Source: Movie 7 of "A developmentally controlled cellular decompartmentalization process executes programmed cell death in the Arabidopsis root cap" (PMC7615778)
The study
The authors use live confocal imaging of Arabidopsis thaliana root tips to follow what happens to cell compartments when lateral root cap (LRC) cells at the root surface die as part of normal development, and test whether this depends on the root cap transcription factor SOMBRERO (SMB).

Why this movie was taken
It shows the smb-3 mutant, for comparison with a wild-type movie using the same kinds of marker. A 5-day-old smb-3 seedling expresses pH3.3::NLS-TdTOMATO (nuclear reporter, magenta) and pH3.3::COX4-mTFP1 (mitochondrial matrix reporter, seen as small foci; apparently shown on a blue-green-yellow intensity scale, though no colour key is given). Loss of the nuclear reporter from the nucleus is used as a sign of nuclear envelope breakdown. Single panel, maximal Z-projection, registered to compensate for root growth. The printed clock runs from 00:00:00 to 00:45:00 (read as h:min:s) over 16 frames, about 3 min apart. No scale bar is visible in the frames seen.

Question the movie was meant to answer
In smb-3 LRC cells, do the mitochondrial and nuclear signals change over time, how, and when relative to each other?

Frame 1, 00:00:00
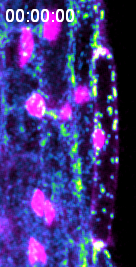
The lateural root cap is a living sheath around the root tip whose surface cells are normally removed by developmentally programmed death. From other work, the NAC transcription factor SMB prepares these cells by switching on death-associated genes, including hydrolases that clear the corpse; in smb mutants, LRC cells persist too long and eventually die abnormally, with poor clearance. The experiment asks whether, without SMB, mitochondria and nuclear envelope still fail, and in what order. COX4-mTFP1 sits in the mitochondrial matrix, so its foci report organelle shape and matrix retention. NLS-TdTOMATO is held in the nucleus by import across an intact envelope, so its escape would report breakdown.

At time zero the outermost long cell, presumably the LRC cell under test, still looks compartmentalised. Its nucleus holds concentrated NLS-TdTOMATO against the inner side, and its mitochondria are separate, bright foci confined to a thin peripheral layer around a dark interior, most likely a large central vacuole. The faint NLS-TdTOMATO outlining this cell could be a normal cytosolic pool or slight early leakage. Both reporters overlap brightly at its two ends, perhaps in thicker cytoplasm or neighbouring cell material. The mitochondria look rounded, but one frame cannot tell whether that is stress. Deeper cells also retain labelled nuclei and have more crowded mitochondria.

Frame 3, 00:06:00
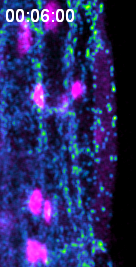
The outer LRC cell is losing its internal compartments in sequence, so death is under way even without SMB. By 3 min, weak NLS-TdTOMATO has spread into the formerly dark interior while the nucleus still looks bright. The likeliest cause is tonoplast failure letting the thin cytosolic layer mix with vacuolar sap. By 6 min the outline and the bright pools at the two ends have faded into an even haze, which supports reading them as this cell's own cytoplasm. The nucleus drops to a faint patch between 3 and 6 min while nuclei in the next cells stay bright, so envelope breakdown explains this better than focus drift or bleaching. Nuclear display is clipped at 0 and 3 min, so a smaller earlier leak could be hidden.

The mitochondria are not untouched. COX4-mTFP1 remains in discrete foci, and those along the outer face stay about as numerous, but their typical brightness roughly halves between 3 and 6 min while foci in deeper cells hold theirs. A weak COX4-mTFP1 haze also rises in the interior, so some matrices are probably already leaking, although dispersal of a cytosolic reporter pool could contribute. Many of these foci barely move, whereas mitochondria in deeper cells rearrange, suggesting that streaming had already stopped here.

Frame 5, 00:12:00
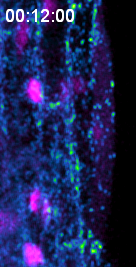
The outer LRC cell keeps its shape while its mitochondria go on leaking. Its NLS-TdTOMATO haze dims through 12 min, while a weak nuclear patch persists, probably reporter trapped in or bound to nuclear remains. In the same interior, a weak COX4-mTFP1 haze strengthens to 9 min and is still present at 12 min, although the nuclear reporter there is fading and the next cell's vacuole stays dark. This is best explained by matrix reporter escaping into the mixed cell contents, with reporter never imported into mitochondria as a possible second source. Both hazes still stop at the cell edge, so the plasma membrane has probably not leaked freely.

Mitochondrial release is partial, however. COX4-mTFP1 foci along the outer face hold nearly the same places and number, about twenty, but dim further. Foci in deeper cells also lose about a third of their brightness, so bleaching accounts for much of the dimming in this interval.

The nucleus of the next cell inward stays bright at 9 min, then drops to a faint, broader patch by 12 min. That could be a second envelope failure, but its cell interior remains dark and a nearby nucleus fades at the same time, so movement out of focus is more likely.

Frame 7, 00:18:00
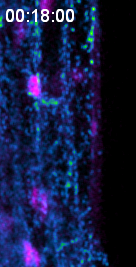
The outer LRC cell is now losing its volume. Its outer face has drawn in toward the root, cutting its apparent width by about two-fifths between 12 and 15 min and leaving it about half as wide by 18 min, while the inner side moves much less. The outer cell adjoining its lower end keeps its outline, so a general shift in focus does not explain the collapse. This is most simply turgor loss: with the tonoplast already open, the plasma membrane probably began leaking solutes and water followed, letting neighbouring tissue and the cell's own wall press it flat.

The nuclear remnant narrows with the cell but keeps some NLS-TdTOMATO, consistent with bound or trapped reporter. The remaining haze does not brighten as the volume shrinks, so some reporter has probably leaked out, degraded or bleached. COX4-mTFP1 foci along the outer face halve in number between 12 and 18 min and lose about half their brightness, while foci in deeper cells dim only slightly. Bleaching alone therefore does not explain this step of mitochondrial signal loss, although the flattening could hide some foci.

The next cell inward keeps a dark interior and a faint, fluctuating nucleus, still giving no evidence of a second death.

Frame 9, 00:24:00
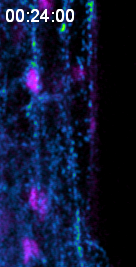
The outer LRC cell is now a flattened corpse, and its collapse has slowed: the strip thins only a little more by 24 min. Its faint NLS-TdTOMATO haze weakens, especially toward the lower end, while the narrow nuclear remnant persists about 18 min after the main release. Reporter is therefore still bound or trapped there, and the remains have not been fully cleared. That would fit weak corpse degradation without SMB, but a wild-type comparison is needed. Almost no COX4-mTFP1 foci remain along the outer face; those lining the corpse's inner side probably belong to the next cell.

That next cell still looks alive. Its interior stays dark, so the vacuole appears intact, and its nuclear patch is clearer at 24 min than at 21 min, which supports focus shift over envelope failure. Mitochondria in deeper cells still regroup, including a cluster at one end wall that disperses by 21 min, consistent with continued streaming, although shifts in focal depth may contribute.

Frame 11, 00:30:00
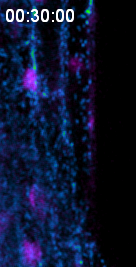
The dead LRC cell has reached a nearly static state, while the living cell beneath it keeps moving its contents. The corpse remains a thin strip with faint NLS-TdTOMATO, weakest toward its lower end. Its nuclear remnant persists about 24 min after the main release; the slightly more compact look at 30 min is too small to call condensation. Dispersal or breakdown of the remaining reporter is therefore slow.

The next cell's nucleus shifts steadily along the cell and slightly inward, while the corpse remnant and the bright deeper nucleus move much less. Directed transport, probably on actin, explains this better than registration error, though tissue shear could contribute. With its still-dark interior and separate, rearranging mitochondria, this supports continued life and suggests that losing the outer neighbour has not quickly triggered its death. The changing foci beside the corpse also support assigning them to this cell.

One deeper nucleus dims without an obvious cell-wide haze, so a focus change remains likelier than envelope failure.

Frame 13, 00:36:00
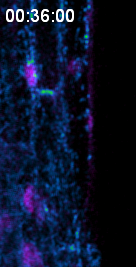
The flattened LRC corpse stays nearly unchanged, while the cells beneath it go on reorganising their mitochondria. NLS-TdTOMATO still marks a narrow nuclear remnant about 30 min after the main release, within a faint, thin strip. The remaining nuclear material is thus being lost slowly, but reporter persistence alone cannot show whether DNA or envelope survives.

In the next cell inward, the nucleus slips back by about half its own width toward the cell's lower end by 33 min, partly undoing its earlier drift, and then moves little. The corpse remnant does not follow and the deeper nucleus moves the other way, so this is probably movement within the living cell. COX4-mTFP1 foci lie closer around this nucleus by 36 min. Its interior remains dark and shows no NLS-TdTOMATO flood, so it still appears compartmentalised half an hour after its neighbour's envelope failed.

In a deeper cell, mitochondria shift among the side wall, the nuclear edge and the end wall, where a bright bar appears by 36 min. It could be a tight cluster or one elongated mitochondrion. Actin-based movement in thin peripheral cytoplasm probably drives this, although focus may exaggerate the brightness; nothing suggests matrix release there.

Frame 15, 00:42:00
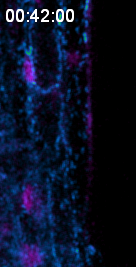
The living cells under the corpse are still redistributing their mitochondria. The bright bar at the deeper cell's end wall breaks into separate foci by 39 min and becomes a thinner, dimmer line curving along that wall by 42 min. This favours a transient cluster over the single elongated mitochondrion I considered. Streaming in the thin cytoplasm probably spread it out, though a change in focal depth may also have altered its apparent brightness and shape.

In the next cell inward, mitochondria leave the nuclear surface and the nucleus moves again toward the cell's upper end. The deeper nucleus shifts a smaller distance the same way, so tissue movement may contribute. The dark interior and discrete COX4-mTFP1 foci still argue against death there.

The outer LRC corpse stays flat and static. Its nuclear remnant is fainter and more drawn out, but NLS-TdTOMATO is still detectable about 36 min after the main release, so its loss remains slow and incomplete.

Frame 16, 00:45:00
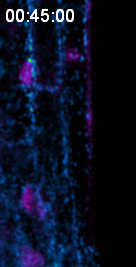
The living cells keep moving their organelles to the end of the movie, and none floods with NLS-TdTOMATO. In the cell beneath the corpse, mitochondria are back against the nucleus, which sits slightly further toward the upper end; their overlap with it is expected in a projection and does not mean entry. The deeper nucleus broadens on its inner side while COX4-mTFP1 foci line its outer flank, probably because it rotated or shifted in depth as streaming carried mitochondria past.

The corpse barely changes. Its thin nuclear remnant still holds NLS-TdTOMATO about 39 min after the main release, and the focus beside it probably belongs to the living neighbour.

In this one smb-3 cell, then, the interior filled and the nucleus emptied within about 6 min. A weak COX4-mTFP1 haze built up alongside and peaked near 9 min, yet mitochondrial foci outlasted nuclear release and disappeared over roughly the next 18 min, during which the cell flattened. Mitochondrial release was therefore partial and drawn out, and complete loss of the foci was not needed for the envelope to fail. SMB is not strictly required for nuclear release, but whether its loss alters timing or clearance needs the wild-type comparison.

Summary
SMB normally prepares lateral root cap cells at the root surface for orderly death and corpse clearance. In this smb-3 root, one outer cell died anyway. At 0 min its NLS-TdTOMATO was concentrated in the nucleus, and its COX4-mTFP1 foci lined a dark, probably vacuolar interior. By 3 min weak NLS-TdTOMATO filled that interior, probably because the tonoplast had failed. By 6 min the nucleus had lost most of its signal, indicating nuclear envelope breakdown. A weak COX4-mTFP1 haze rose in the same interior and peaked near 9 min, so some matrix reporter probably escaped. Even so, about twenty foci stayed visible along the outer face to 12 min, dimming as they did, and almost none remained by 24 min. The cell lost about half its width between 12 and 18 min, most of it by 15 min, probably as the plasma membrane leaked and turgor fell. A thin corpse with a faint nuclear remnant remained at 45 min. Underlying cells kept dark interiors, nuclear NLS-TdTOMATO and moving mitochondria, so death did not visibly spread, although both reporters dimmed across the tissue.

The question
Both signals changed. Nuclear NLS-TdTOMATO dropped sharply between 3 and 6 min while spreading through the cell. COX4-mTFP1 foci began to dim in the same interval, but they survived nuclear release and vacuolar filling and disappeared mostly between 12 and 24 min. Mitochondrial release thus overlaps nuclear release and finishes well after it. The wild-type comparison movie shows the opposite order: foci are lost from the margins of a dying cell while its nucleus is still bright, and the nucleus then empties about 3–6 min later. The comparison supports a role for SMB in making mitochondrial release early and abrupt. The movie answers the question for one cell. Bleaching and flattening contribute to the loss of foci, the haze may include reporter never imported into mitochondria, and imaging stress is not excluded.

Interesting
First, the interior filled about 3 min before the nucleus lost most of its signal, so vacuolar rupture might precede envelope failure in smb-3. Nuclear display is clipped at 0 and 3 min, so a smaller earlier leak could be missed. The smb-3 movie with a plasma membrane marker shows the same order more clearly: the interior fills by 6 min while the nucleus stays bright to about 12 min. In wild type, vacuolar collapse instead comes several minutes after envelope breakdown (PMC10980337). I am fairly confident in this reversed order; tonoplast and vacuolar pH markers imaged every few seconds could test whether one failure causes the other.

Second, flattening came roughly 6–12 min after nuclear release, so the plasma membrane or wall may briefly hold the cell's shape after internal compartments fail. The adjoining outer cell kept its outline, so this is not just focus drift. The delay is clear, but its cause is a guess. Propidium iodide entry together with a plasma membrane marker would test it.

Third, the nuclear remnant kept NLS-TdTOMATO for about 39 min after release and was carried upward. Deeper nuclei moved by amounts that grow steadily along the root, as if this tissue lengthened by roughly a quarter in 45 min, and the remnant fits that pattern. The corpse is therefore probably stuck to elongating cells, as expected if smb-3 cells persist into the elongation zone and are not cleared (PMC11556792). Stretch also explains most of the net drift of the nucleus beneath, but not its short back-and-forth movements. The remnant may hold reporter bound to undegraded chromatin; histone and DNA labels, compared with wild type, would help.

